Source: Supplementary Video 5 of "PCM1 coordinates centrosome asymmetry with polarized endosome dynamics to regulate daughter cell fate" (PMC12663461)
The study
The authors film radial glia progenitors, the neural stem cells of the embryonic zebrafish forebrain, as they divide in living embryos about 24 h after fertilization, and test what the pericentriolar protein Pcm1 does in them.

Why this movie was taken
It is the pcm1 morpholino (knockdown) example in a set that also has a control morpholino, a pcm1 knockout and a morpholino plus pcm1 mRNA embryo. Blue is Myr-TdTomato (cell membrane), green is centrin-GFP (centrosomes), and magenta is internalized Notch ligand Delta D (Dld), labelled by an Atto647N-coupled antibody injected into the brain ventricle, marking Dld endosomes. A title card comes first, then a single panel with drawn axes: basal is up, posterior is to the right. Each frame is a maximum projection of 8 confocal planes 1 µm apart, given as 30 s apart; a clock in minutes is printed and reads 20 min at the end. Scale bar 5 µm.

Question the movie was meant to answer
Where are the Dld endosomes, and how do they move and get shared between the two daughter cells, when a progenitor with reduced Pcm1 divides?

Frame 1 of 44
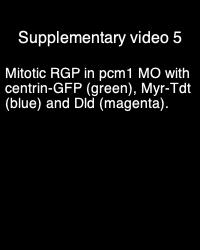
Radial glia progenitors in the zebrafish forebrain span the neuroepithelium, with an apical foot on the ventricle and a basal process toward the outer surface, and they round up at the ventricle to divide. Many divisions at this stage are known to be asymmetric, one daughter staying a progenitor and the other heading toward neuronal fate, with Notch signalling separating them. DeltaD taken up from the surface travels in endosomes. In zebrafish spinal cord precursors, Sara endosomes carrying Notch cargo move on central spindle microtubules and go mainly to the daughter that keeps dividing (PMC11006876). Sharing in the forebrain could likewise use the central spindle, or transport by dynein toward the spindle poles. Pcm1 scaffolds the centriolar satellites that surround centrosomes and help deliver proteins to and from them, so it could influence either route.

The experiment lowers Pcm1 with a morpholino and follows Dld endosomes, labelled by antibody taken up from the ventricle, against centrin-GFP at the centrosomes and Myr-TdTomato outlining the cell. In the control-morpholino cell of this set, the endosomes stay mostly away from both centrosomes, much of the label near the division plane, and roughly 80–90% of Dld ends on the posterior side. If Pcm1 matters, that one-sided split, rather than any gathering at centrosomes, is what may change.

This opening frame is only the title card, naming a mitotic progenitor in a pcm1 morphant; no cell is visible yet, so its mitotic stage and endosome positions remain unknown.

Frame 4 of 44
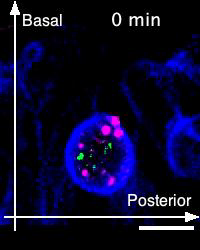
The progenitor has rounded up for mitosis, as its smooth Myr-TdTomato outline, about 6.5 by 7.5 µm, shows. Two main centrin-GFP foci sit roughly 3 µm apart in projection, a stronger one near the anterior cortex and a weaker one deeper in the cell, posterior and slightly basal. The centrosomes have therefore separated, probably to build a spindle lying mostly along the anteroposterior axis. Fainter centrin specks lie between and around them, which the control-morpholino cell does not show; low Pcm1 might scatter centrin, but the knockout cell has hardly any, so a dimmer reporter shown at higher gain is also possible. Without a DNA marker, prophase, prometaphase and metaphase cannot be told apart.

The Dld endosomes are dispersed and mostly peripheral. Three large ones cluster near the basal-posterior cortex, two smaller ones flank the anterior centrosome and another lies near the apical side. The control-morpholino cell also keeps its endosomes at the periphery, away from its centrosomes, so this scatter is not by itself a sign of lost tethering. Most of the label is already on the posterior side, the side that receives most Dld in the control cell, though this early bias need not predict inheritance.

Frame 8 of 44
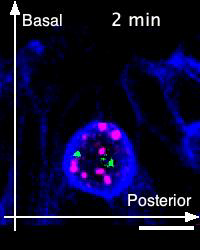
The progenitor is still in mitosis before anaphase. It stays round, and its centrosomes hold about 3 µm apart in projection, with no sign of the poles separating. The line between them rocks, and the posterior centrosome goes from slightly basal to slightly apical of its partner. This is probably a spindle still being positioned by pulling from the cortex, though focus and noise also shift the centrin-GFP signal.

The Dld endosomes move but do not gather. The basal-posterior group stays near the cortex as its members crowd together and then part again, so fusion is not shown. On the anterior side, label comes up against the centrosome within about a minute, then lies roughly 1 µm apical to it by 2 min. Two further spots now lie in the cell interior, between the poles. Some transport or drift therefore persists with low Pcm1, while stable capture at a centrosome is not evident. The early posterior bias has weakened, with label now on both sides, but inheritance remains undecided.

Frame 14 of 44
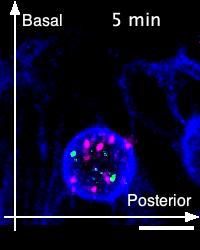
The progenitor is still in mitosis, and its spindle poles are probably spreading and turning. The centrosomes go from about 3.2 to 4.2 µm apart in projection, mostly from 4 min on. Their axis, nearly level at 3 min, tilts by about 30–40° as the two move in opposite directions, the posterior centrosome apically and the anterior one basally, which is a turn of the whole spindle consistent with cortical pulling. Because the cell stays round, with no elongation or furrow, this need not be anaphase; spindle lengthening or tilting into the projection plane could produce the same change.

The Dld endosomes remain mobile without gathering stably at either pole. Several crowd at the basal cortex around 4–5 min, then spread again within about 30 s, so that cluster was transient and lay away from both centrosomes. The control-morpholino cell gathers endosomes basally too, so this crowding is not peculiar to low Pcm1. One endosome now touches the posterior centrosome, but largely because the centrosome moved toward it. The anterior centrosome had close neighbours at 3 min yet keeps none. Projected contact cannot prove or exclude attachment, and inheritance is still open.

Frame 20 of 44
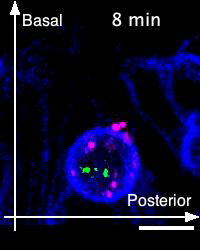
The spindle is still turning before anaphase, and now appears to swing partly out of the viewed plane. The posterior centrosome climbs basally until about 7 min while the anterior one drops apically by about 2 µm, so the tilt of their axis reverses, turning some 70° in 2 min; the posterior one then drops back level with its partner. Their projected separation falls unevenly from about 4.2 to 1.8 µm. The cell stays round, so the earlier spreading was not lasting pole separation. Cortical dynein pulling on astral microtubules probably drives this rocking, although real spindle shortening is possible without depth information. The control-morpholino and knockout cells hold their spindle axes much steadier before anaphase, but the knockout's steadiness argues against low Pcm1 as the simple cause.

The endosome touching the posterior centrosome at 5 min was left apically when that centrosome moved, which argues against a firm link there. Another lies close to the same centrosome near 7 min without a lasting association. Most of the strongest Dld signal settles at or just beyond the basal membrane. It could be in this cell's basal process or a neighbour, so it cannot safely be counted for inheritance. The remaining endosomes stay dispersed; the control cell's endosomes do not gather at its centrosomes either.

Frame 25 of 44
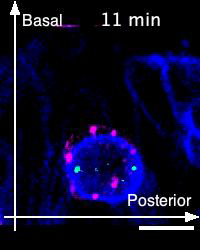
The progenitor is probably entering anaphase. Its centrosomes stay within about 2 µm in projection until the first 10-min frame, then spread to about 5 µm in roughly a minute. This exceeds any earlier separation and brings both poles close to opposite cortices along the anteroposterior axis, as the cell widens slightly along it. Much of that jump is probably the spindle swinging back into the viewed plane, since the poles were already 4.2 µm apart at 5 min and spindle elongation alone would seldom be so fast. There is no furrow yet.

The Dld endosomes do not follow the poles. One bright endosome in the apical-posterior interior stays almost in place while the posterior centrosome sweeps about 3 µm toward the posterior cortex. It lies more than 2 µm from that centrosome before, during and after the move, so it was not riding with the pole, but a broken attachment is not shown either. Another has shifted from the interior to the basal cortex, and label flickers around the anterior and posterior edges, some possibly in neighbours. The remaining label straddles the expected division plane, so both daughters could inherit some. The control-morpholino cell also keeps endosomes between its separating poles, so lagging behind the centrosomes is not itself a defect.

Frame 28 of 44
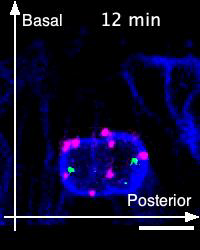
The progenitor is now clearly in anaphase B: the whole cell lengthens along the spindle, to about 8 µm anteroposteriorly, while thinning apicobasally. Its centrosomes stay near 5 µm apart at first, then spread to nearly 6 µm, with the posterior one slightly more basal. This elongation supports the earlier anaphase reading. The membrane flattens over the equator, with a slight basal step and perhaps a shallow apical dent, probably the start of furrowing by a contractile actomyosin ring; ingression is not yet clear.

The Dld endosomes are not sorted to one pole. The bright interior endosome stays near the equator, slightly posterior to the midpoint, as others sit at the basal and apical edges near the likely cleavage plane. Central spindle microtubules could hold the interior one there, though simply being left behind is equally possible. Spots pass close to the posterior centrosome at the first 12-min frame, and one remains within about 1 µm at the cortex, so contact with low Pcm1 is possible but not shown to last. Other label lies basal-anterior, leaving both daughters likely to inherit some.

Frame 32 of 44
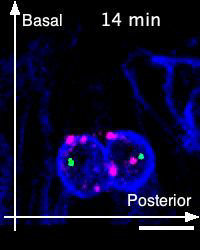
The progenitor is now in cytokinesis. A contractile actomyosin ring is probably drawing the membrane in between the poles, as furrows appear at both edges by the first 13-min frame and deepen, most clearly from the basal side. Two rounded daughters of similar size are now outlined by Myr-TdTomato, though whether the bridge is closed cannot be seen. The centrosomes spread only slightly more, to about 6.4 µm.

One interior Dld endosome leaves the equator and travels steadily toward the posterior centrosome, closing from about 2.6 to under 1 µm in 1.5 min and then staying beside it. That direction suggests minus-end-directed transport on microtubules, so low Pcm1 has not abolished it. Dynein is the obvious candidate, although in zebrafish spinal cord precursors lowering a dynein subunit did not stop endosomes leaving the cleavage region (PMC11006876). The brightest interior endosome instead stays at the cleavage plane, probably on its posterior side, where central spindle microtubules could hold it. Two basal endosomes on the outer edge and an apical one lie with the anterior daughter, and another basal one with the posterior, so both daughters appear to inherit label. The spot at the posterior edge has faded and may have belonged to a neighbour.

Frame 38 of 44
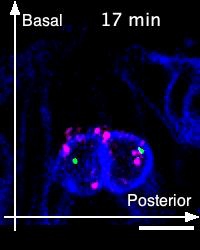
The two daughters are now settling against each other as cytokinesis finishes. The basal cleft narrows and Myr-TdTomato forms a broad, straight border between them, probably as new membrane and cell-cell adhesion build up, although abscission cannot be seen. Their centrosomes draw back slightly, from about 6.6 to 6.1 µm apart, so pole separation has stopped.

The posterior daughter gathers Dld near its centrosome. A second endosome joins the first by 15 min; the two overlap and then part, so fusion is not shown, and both remain within about 1 µm. Its likely source is the bright endosome at the cleavage plane: that one loses about half its signal by 15 min, and in between a faint smear reaches from it into the posterior daughter. Part of it was therefore probably dispatched from the central spindle to the posterior pole, though label moving through depth could look the same. Its remnant lies on the border and is lost there by 17 min. The anterior daughter has only passing spots near its centrosome, with other label staying peripheral, including a persistent apical endosome.

Basal label around the cleft comes and goes, partly outside the membrane, and may not belong to either daughter. Both still hold Dld, split roughly evenly about the border, but the exact share remains uncertain.

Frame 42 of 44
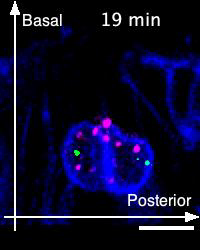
The daughters are reshaping as they settle after division, while their Dld endosomes redistribute. The posterior daughter briefly bulges at its basal-posterior corner at 18 min, then by 19 min Myr-TdTomato outlines a basal nub at the border, bearing the brightest Dld spot. This is probably cortical remodelling, possibly around a basal process, and the spot cannot be assigned to either daughter.

In the posterior daughter, one endosome appears to leave the centrosome, going from about 0.5 to over 3 µm away, perhaps by plus-end-directed motors. The brighter one stays within about 1.2 µm until the last frame, when the gap reaches about 1.6 µm. Association there lasts minutes and then loosens. In the anterior daughter, the apical endosome, if it is the same one, moves unevenly from about 3 to 1.4 µm from its centrosome. Both daughters now hold several scattered endosomes, with about 40–55% of the projected label on the posterior side of the border. At the same minutes the control-morpholino cell has more than 80% there, so the near-even split fits impaired sorting at low Pcm1. These are single cells, and label at the nub and outer edges leaves the morphant's share uncertain.

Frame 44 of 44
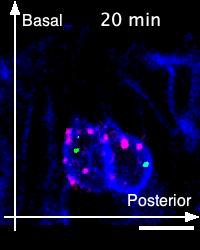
The daughters end the movie with Dld endosomes in both and no lasting gathering at either centrosome. The centrosomes hold about 6.5 µm apart, so pole separation is over. In the posterior daughter, the endosomes line up beneath the basal cortex. The nearest is about 1.7 µm from the centrosome and the brightest about 2.8 µm. The three spots at the first 20-min frame become two, which could be fusion or overlap. In the anterior daughter, the endosome that had approached its centrosome retreats from about 1.4 to 2 µm, perhaps by bidirectional motor transport.

New label appears along the anterior daughter's outer edge, but its abruptness and straight-cut margin suggest neighbouring label clipped by masking, so I would not count it. The bright spot on the basal nub smears and disappears, its destination unknown.

Overall, endosomes move and briefly reach a centrosome with low Pcm1, and Dld divides roughly evenly. The control-morpholino cell differs in the split, not in centrosomal contact: its endosomes stay mostly away from the centrosomes yet go mainly to the posterior daughter. Two further single cells bear on this: more label ends posteriorly in the rescue cell, and nearly all anteriorly in the knockout. This fits Pcm1 helping bias Dld endosomes toward one daughter, but gives no support for Pcm1 anchoring them at centrosomes in late mitosis.

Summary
A radial glia progenitor rounds up at the ventricle, builds a spindle between its centrosomes, and shares its cytoplasm and signalling endosomes between two daughters. In zebrafish spinal cord precursors, endosomes with Notch cargo go mainly to the daughter that keeps dividing, by way of central spindle microtubules (PMC11006876). In this pcm1 morphant, the progenitor stayed round until about 10 min while its centrosome axis swung and the Dld endosomes moved without gathering stably. Anaphase probably began around 10–11 min, when the centrosomes spread to about 5 µm in projection; the cell clearly elongated by 12 min. Furrows deepened from 13 min, and by 17 min Myr-TdTomato formed a border between two similar-sized daughters. One endosome travelled from the equator to the posterior centrosome around 12–14 min, and a second joined it by 15 min, probably from the bright endosome at the cleavage plane. Both had moved away by 20 min, when each daughter contained Dld in roughly even amounts. Directed movement thus seems to persist with low Pcm1, while strong one-sided inheritance was not seen.

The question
The movie answers partly. Before division, Dld endosomes are scattered through the interior and cortex (frame 14, 5 min). At anaphase, they lie around the periphery, with a bright one in the posterior interior that stays over 2 µm from its centrosome (frame 25, 11 min). Later, two endosomes sit beside the posterior centrosome (frame 38, 17 min), but that association has loosened by frame 44 (20 min). From 15 min on, about 40–55% of the projected Dld lies on the posterior side. The control-morpholino cell ends with roughly 90% there, the rescue cell also with more posteriorly, and the knockout cell with nearly all anteriorly. Since the control's endosomes stay mostly away from its centrosomes, the difference lies in which daughter receives Dld, not in lost centrosomal tethering. The exact split is uncertain because basal and edge spots may belong to neighbours and projection hides depth. Four single cells, one per condition, cannot establish a Pcm1 effect; many divisions must be scored.

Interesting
First, endosomes reach the posterior centrosome transiently during cytokinesis in this morphant, more than in the control cell, whose late endosomes stay toward the new border or elsewhere in the cell. Low Pcm1 might therefore let endosomes run to the pole rather than keep them from it. I am moderately confident in the movement, but not in its mechanism or in a difference resting on two cells. Faster volumetric tracking with a microtubule marker, and acute dynein inhibition, would test it.

Second, a bright endosome stays near the equator as the poles separate (11–12 min), fades from about 14 min as a second endosome appears beside the posterior centrosome, and is gone from the cleavage plane by 17 min. Central spindle microtubules might hold it and then dispatch it, as described for Sara endosomes. Its lag is fairly clear; its transfer is probable, not proven. Central spindle labelling and photoconverted endosomes would test this.

Third, the centrosome axis swings repeatedly before anaphase, about 70° between 5 and 7 min, with projected separation falling from about 4.2 to 1.8 µm. The control cell's axis stays within about 15° and the knockout's within about 5°, while the rescue cell's swings by up to about 40°. The knockout argues against low Pcm1 as a simple cause, so spindle stage or ordinary variation may explain it. Three-dimensional pole tracking in many embryos would test this.

